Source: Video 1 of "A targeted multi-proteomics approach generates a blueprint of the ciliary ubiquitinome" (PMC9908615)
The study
The authors use proteomics in two mammalian cell lines to list proteins linked to ubiquitination at the primary cilium, then follow up CAV1, a structural component of caveolae (small flask-shaped invaginations of the cell membrane), by imaging.

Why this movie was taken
To follow CAV1 near the cilium in living cells. Human RPE1 cells stably express wild-type CAV1-eGFP (green) and RAB8A-mCherry (red, used to mark the cilium). Cells were serum-starved to induce cilia and imaged by spinning disk confocal (100x objective, 488 and 561 nm lasers) every 10 s. The large upper panel is the merge; below are red alone (left) and green alone (right). The clock, top left, reads minutes:seconds, from 00:00 to 11:10. Scale bar 5 µm.

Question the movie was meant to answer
Where is CAV1-eGFP relative to the RAB8A-marked cilium, and does its distribution change or stay the same over time?

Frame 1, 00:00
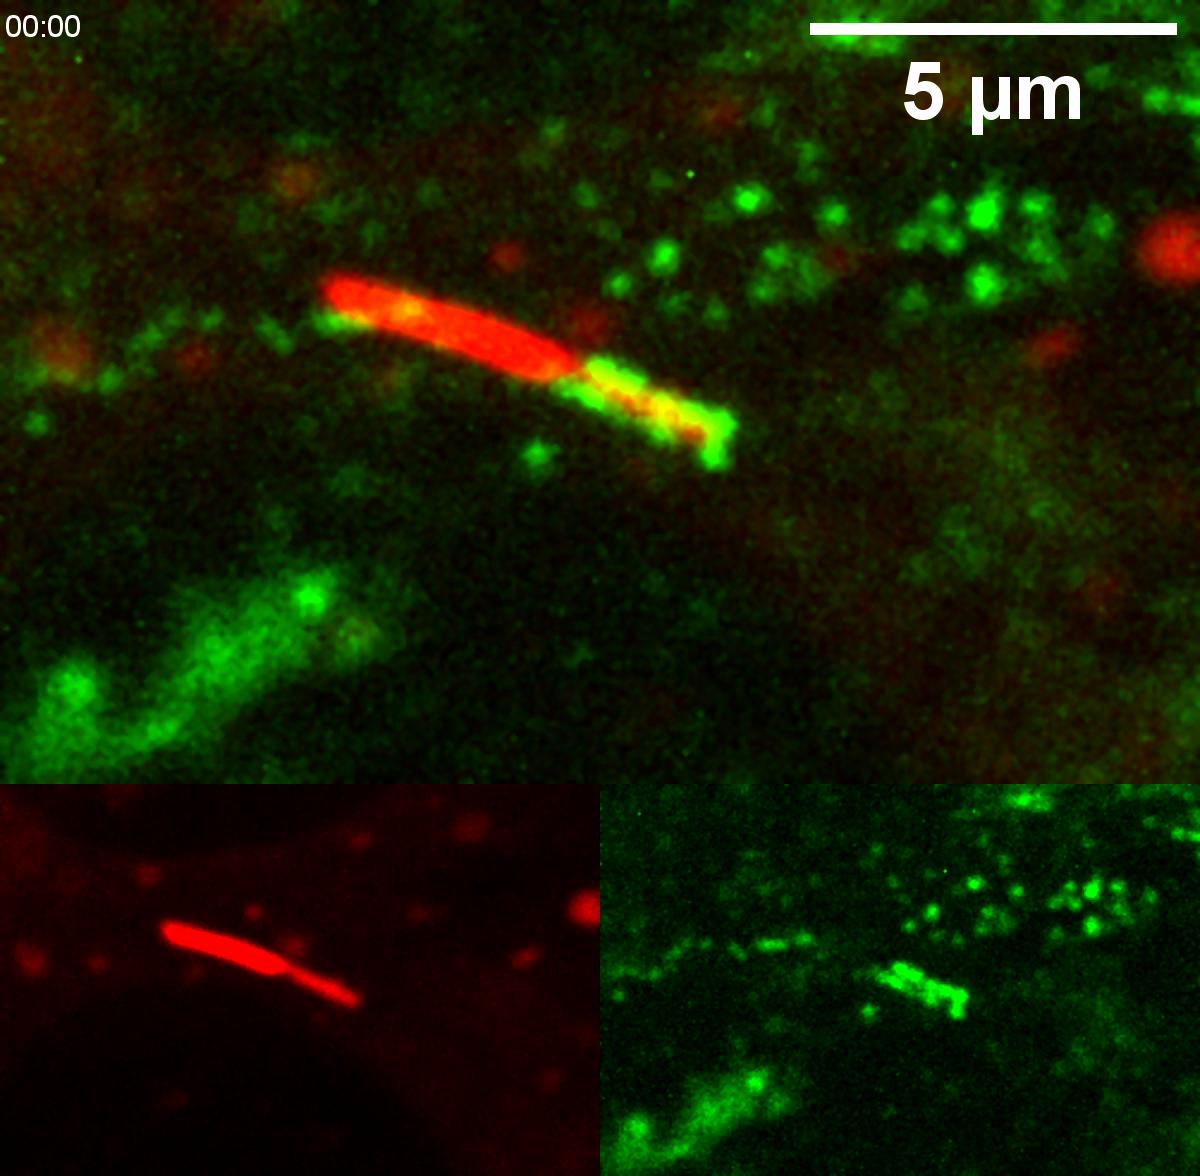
The RPE1 cell, starved of serum, has left the cell cycle and built a primary cilium, a microtubule-cored sensory antenna whose membrane is kept distinct from the rest of the cell surface. RAB8A, a small GTPase that helps deliver membrane to the cilium, fills it here along about 6 µm. In RPE1 cells the proximal cilium often sits in a ciliary pocket, an infolding of the plasma membrane active in trafficking. CAV1 oligomerises in cholesterol-rich membrane to build caveolae, normally stable coats that can also bud off as carriers. The experiment asks whether CAV1 holds a fixed place at the cilium or comes and goes.

At the start, CAV1 is concentrated along one part of the cilium, about 2.4 µm long with its end hook, where the RAB8A signal is thinner. It forms two beaded tracks flanking RAB8A and hooks around the end, as expected if CAV1 coats a sheath around the shaft. This is probably the pocket, making that end the base. No basal body marker confirms it, but other work in RPE1 cells finds CAV1 enriched at the transition zone, just beyond the distal appendages of the mother centriole (PMC5290278). The thicker RAB8A segment largely lacks CAV1, apart from a string of CAV1 puncta meeting its far end and running alongside it. Elsewhere, CAV1 puncta are probably caveolae or carriers, while separate RAB8A spots are probably vesicles.

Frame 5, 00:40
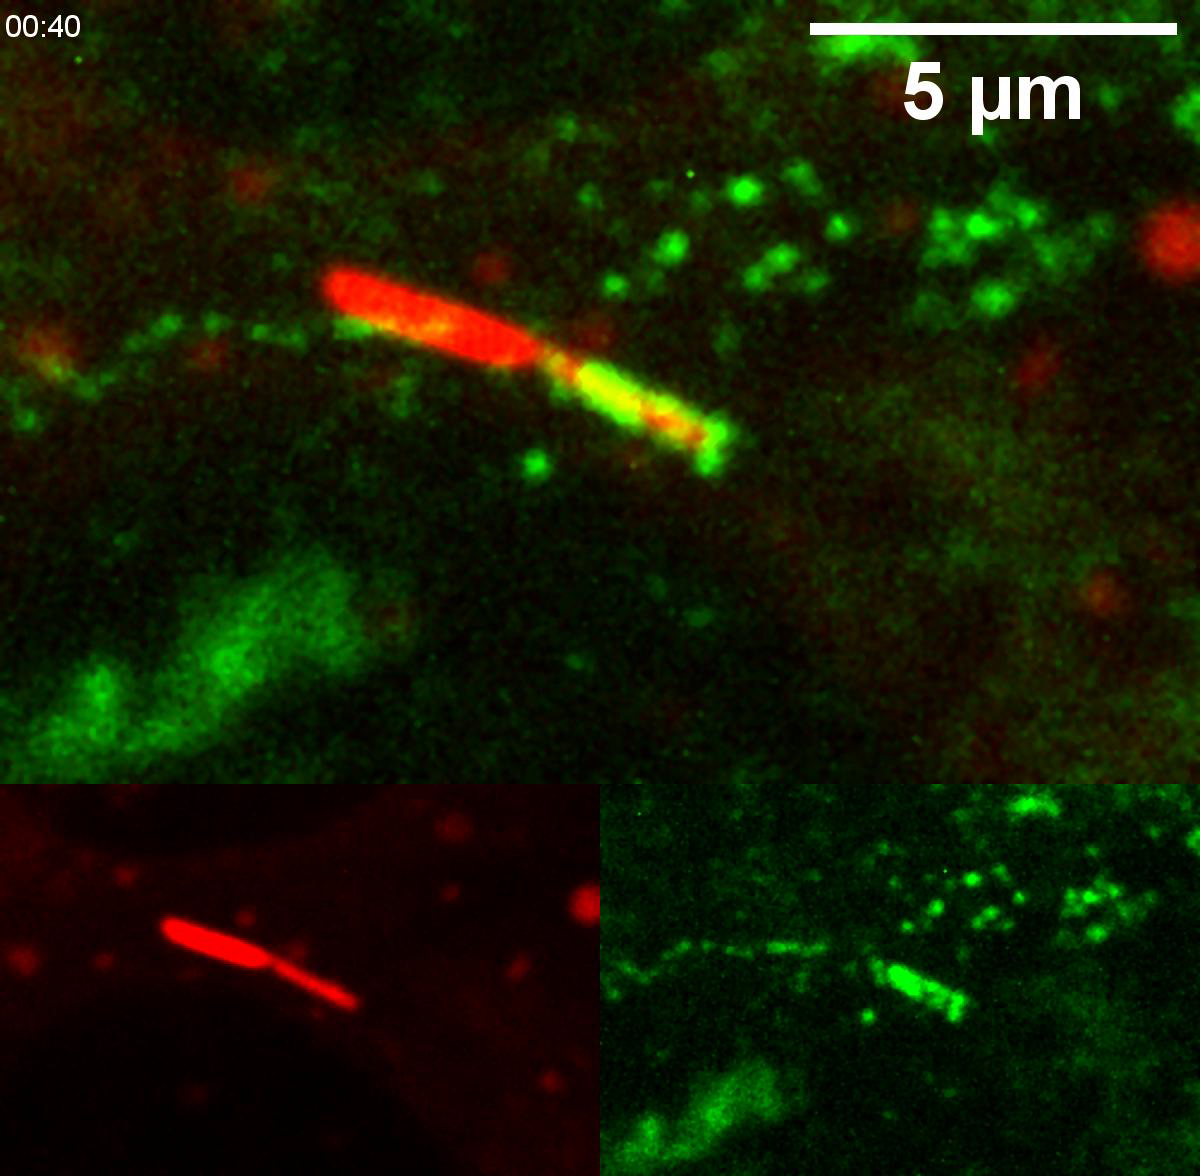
The cilium redistributes its RAB8A-rich membrane while the CAV1 sheath stays anchored. The thick RAB8A segment retracts toward the presumed tip by about 0.6 µm, mostly within the first 10 s, then its edge wavers without returning. Both ends of the cilium hold their positions, so this is unlikely to be disassembly or tilting of the whole shaft. A dilated stretch of ciliary membrane has probably narrowed there, although local bending out of focus could contribute.

The retraction exposes a thin, CAV1-poor stretch between the thick segment and the sheath. Thinning therefore does not require a CAV1 coat, though the two boundaries coincided at the start. CAV1 rearranges slightly within the sheath: a gap beside the basal hook comes and goes, but the hook persists, as expected of a stable coat on mobile membrane.

A nearby CAV1 punctum barely moves and others shift only locally, whereas one RAB8A spot drifts about 0.4 µm, consistent with a mobile vesicle.

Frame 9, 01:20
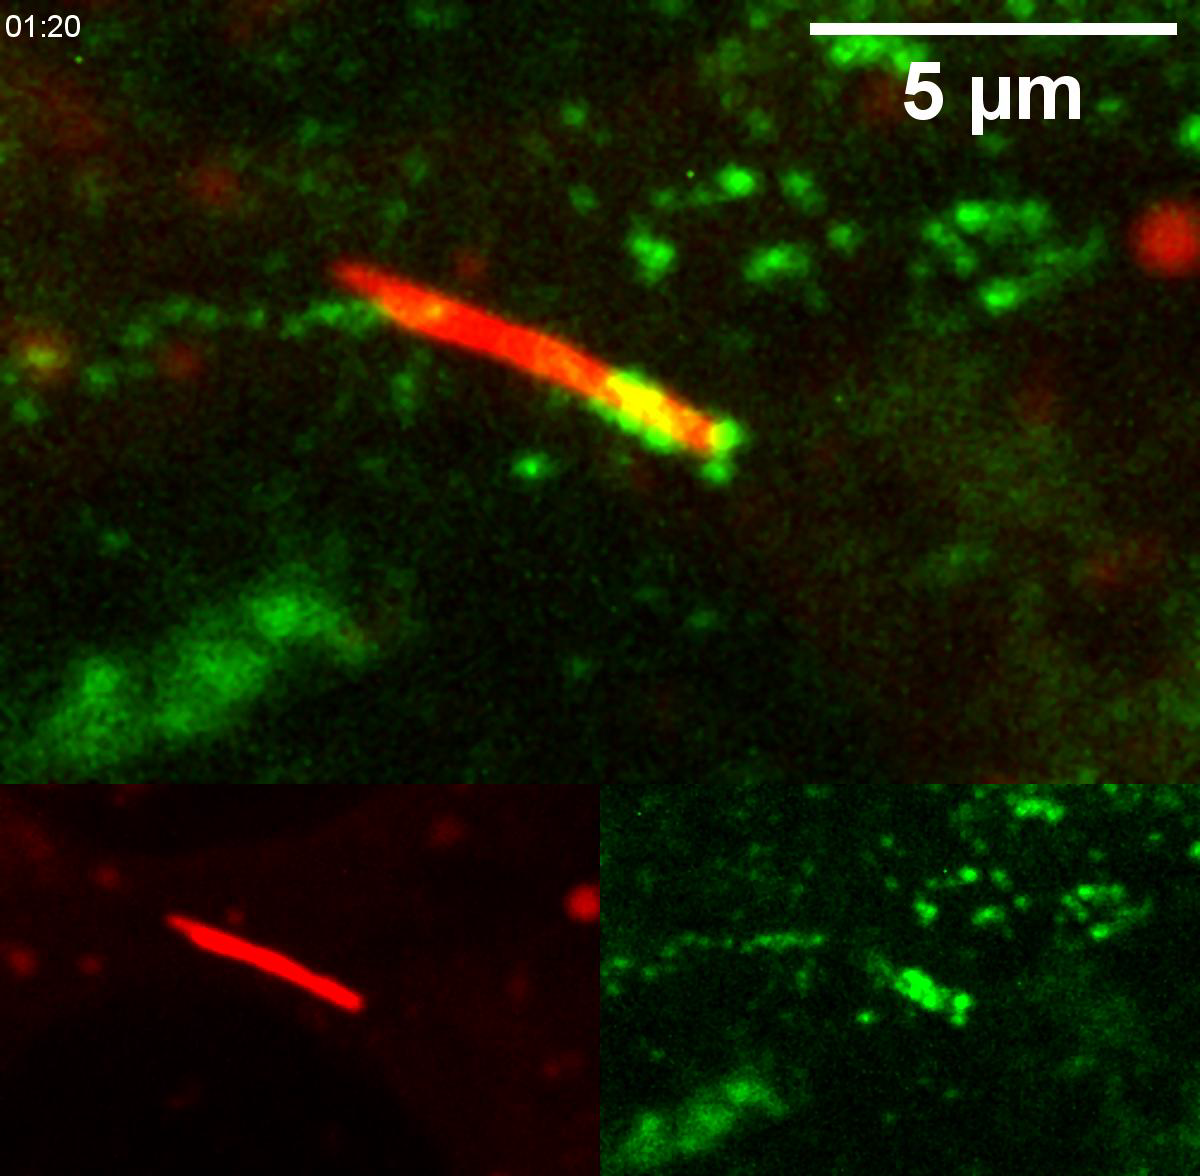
The cilium shifts its RAB8A-rich membrane back toward the presumed base, so the earlier retraction was reversible. The wide segment and thin stretch persist until 01:00. By 01:10 the thin stretch has filled, and by 01:20 the tip has tapered while RAB8A also strengthens inside the CAV1 sheath. Filling before tapering, with both ends nearly fixed, suggests a membrane bulge spreading along the shaft; tilt through the focal plane could still contribute, and apparent width partly reflects RAB8A brightness.

The CAV1 sheath stays at the base but rearranges. It loosens into separate beads around 01:00, then its strongest signal gathers into a shorter stretch closer to the two-lobed hook, leaving only faint CAV1 tipward. RAB8A thickening within it suggests that the coat does not rigidly constrict the cilium; the sheath probably yields as the enclosed membrane expands.

Outside the cilium, two CAV1 puncta come together into one cluster, through clustering or fusion, while another beside the base barely moves.

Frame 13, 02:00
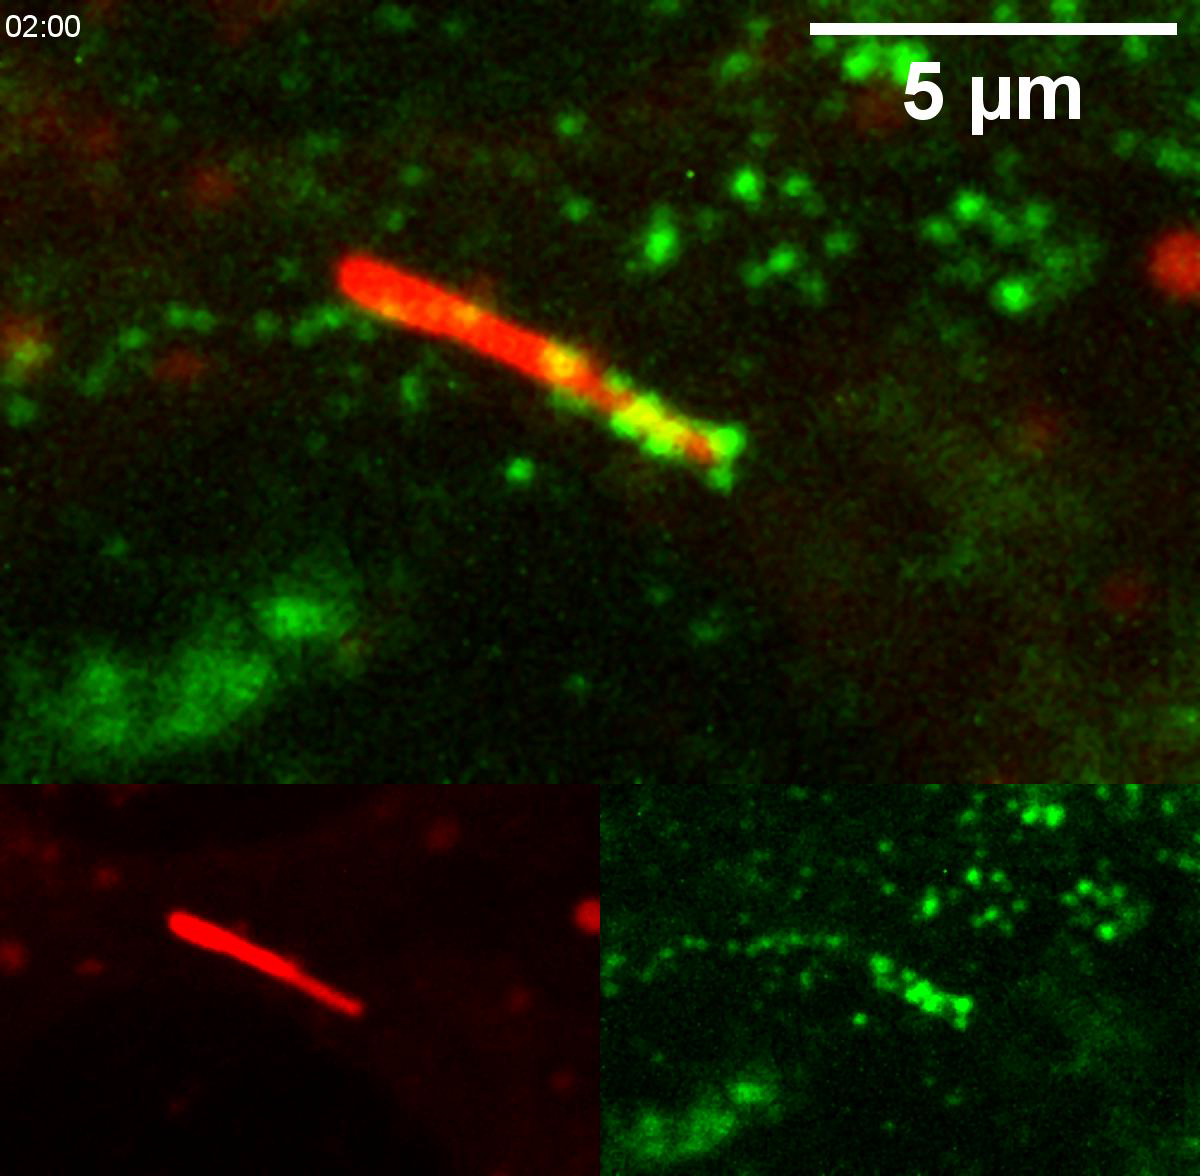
The cilium swings its RAB8A-rich membrane back toward the presumed tip, showing that it alternates between two shapes. The tapered tip persists until 01:50; within the next 10 s it becomes blunt and wide while RAB8A narrows inside the CAV1 sheath, with both ends nearly fixed. Opposite changes at the two ends suggest a membrane bulge moving along the shaft, perhaps driven by tension or fluid pressure. A rocking shaft could mimic this, and CAV1 puncta elsewhere also look crisper at 02:00, so a focus shift may contribute.

The CAV1 sheath re-extends tipward. By 01:50 it separates into beads, before the tip widens, and by 02:00 these span about 2.6 µm, with the outermost near the edge of the wide segment. CAV1 therefore probably redistributes as discrete assemblies, while the basal hook remains anchored.

Away from the cilium, a CAV1 cluster briefly forms a ring and then loosens, whereas the punctum near the base barely moves.

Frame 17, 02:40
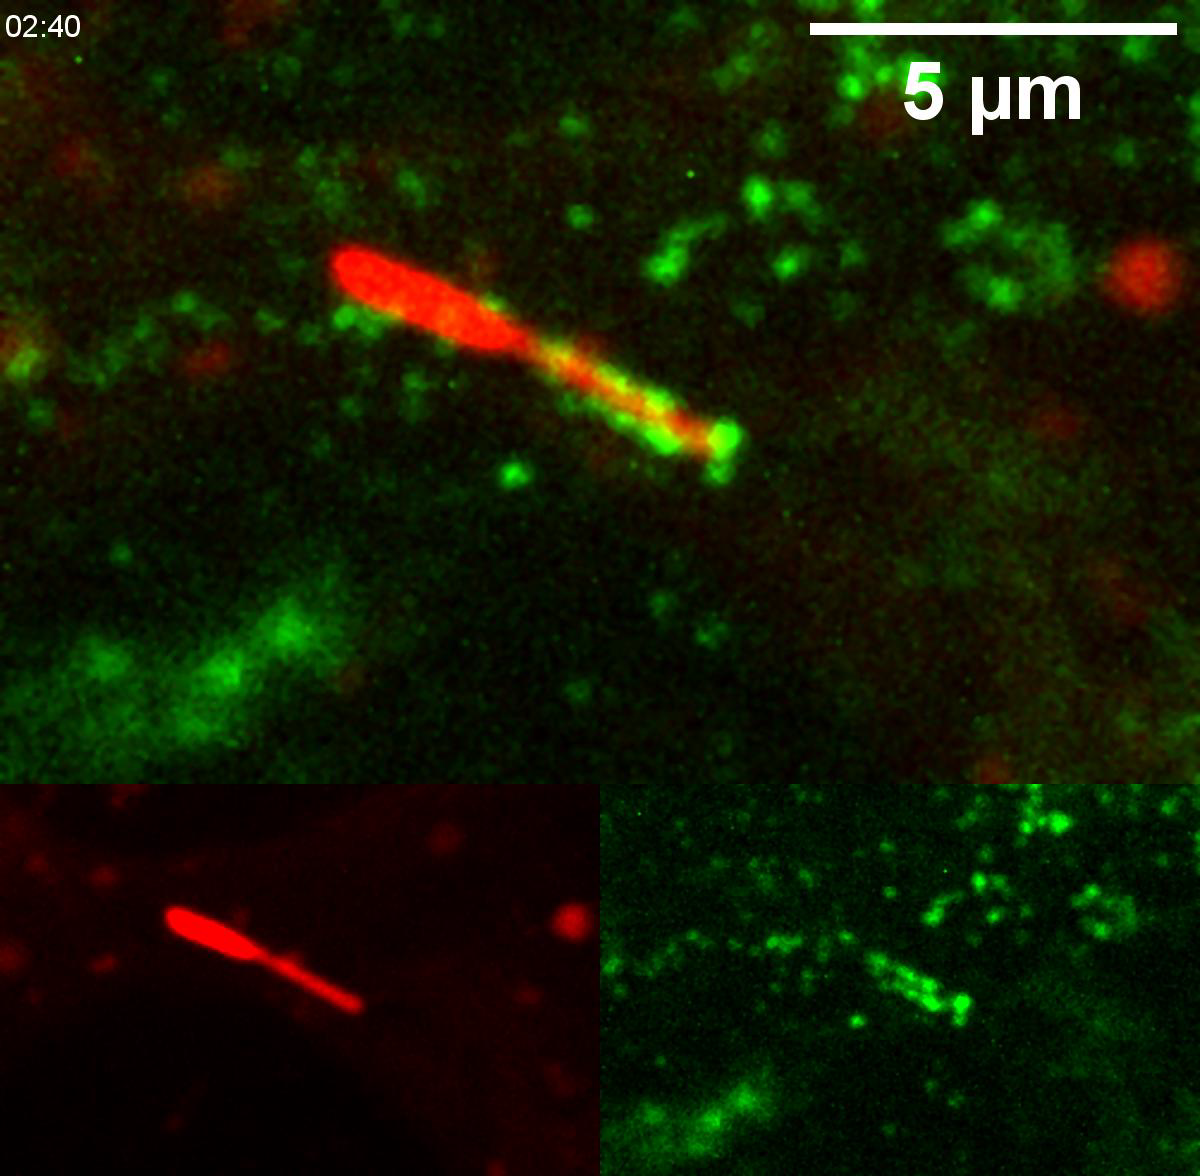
The cilium draws its RAB8A-rich membrane further toward the presumed tip, leaving two distinct domains. The taper persists until 02:20. A neck appears by 02:30 and sharpens by 02:40, moving the edge of the wide segment about 0.8 µm tipward while both ends stay nearly fixed. A membrane bulge probably settles into a compact shape here; the basal CAV1 remains crisp, which argues against defocus of the whole cilium, though not against local bending.

The CAV1 sheath remains anchored by its basal hook and reorganises from beads into two flanking tracks, about 2.7 µm long, which now reach almost to the neck. At 00:40 a similarly thin stretch lacked CAV1, so coat and narrowing can separate. CAV1 may gather where the membrane narrows, or the pocket may restrain swelling; these frames cannot decide.

Away from the cilium, a large RAB8A compartment moves about 0.6 µm toward a ring-like CAV1 cluster, mostly after 02:30, without visibly merging.

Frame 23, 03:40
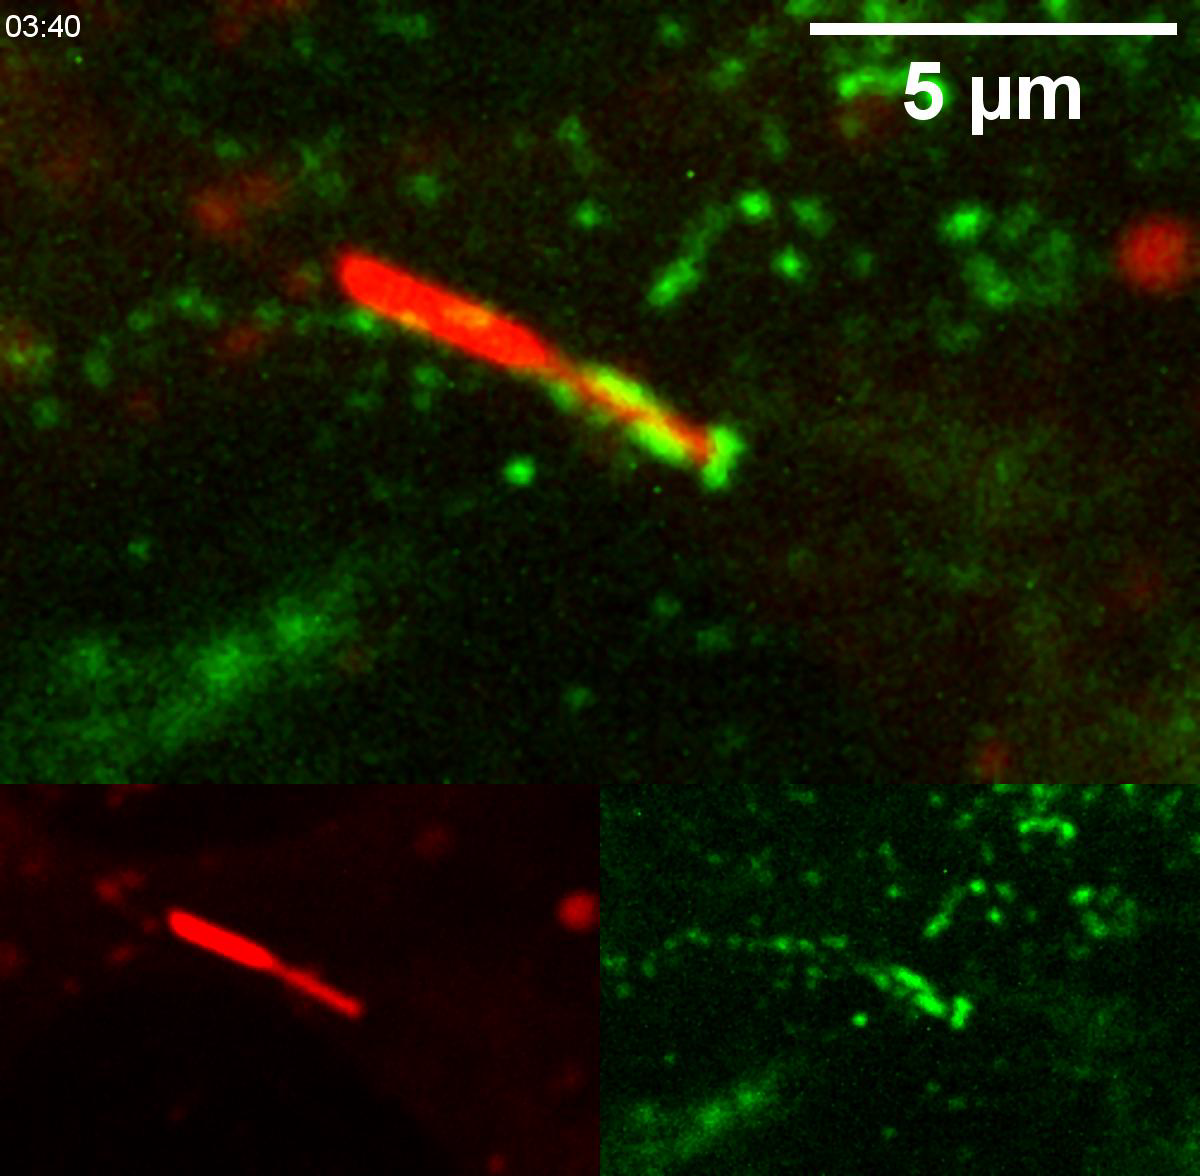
The cilium lets its RAB8A-rich membrane creep back toward the presumed base, so the compact shape I described at 02:40 was not a resting state. The wide segment shortens a little more by 02:50, then its basal edge advances about 0.7 µm over 50 s, relative to a nearly fixed tip. Earlier switches took about 10 s; this slow advance, with the neck still visible, fits gradual redistribution of membrane or fluid better than a rocking shaft.

The CAV1 sheath compacts as the bulge approaches: its tipward part fades, while the remaining signal thickens into two offset tracks nearer the persistent hook. CAV1 is probably rearranging to accommodate the enclosed membrane, though the order does not show which drives which. CAV1 spots also overlap the wide segment from about 03:10, perhaps lying above or below it.

Small RAB8A spots, probably vesicles, gather beside the tip without visibly fusing. The large RAB8A compartment moves away from the CAV1 ring, so their approach produced no visible merger.

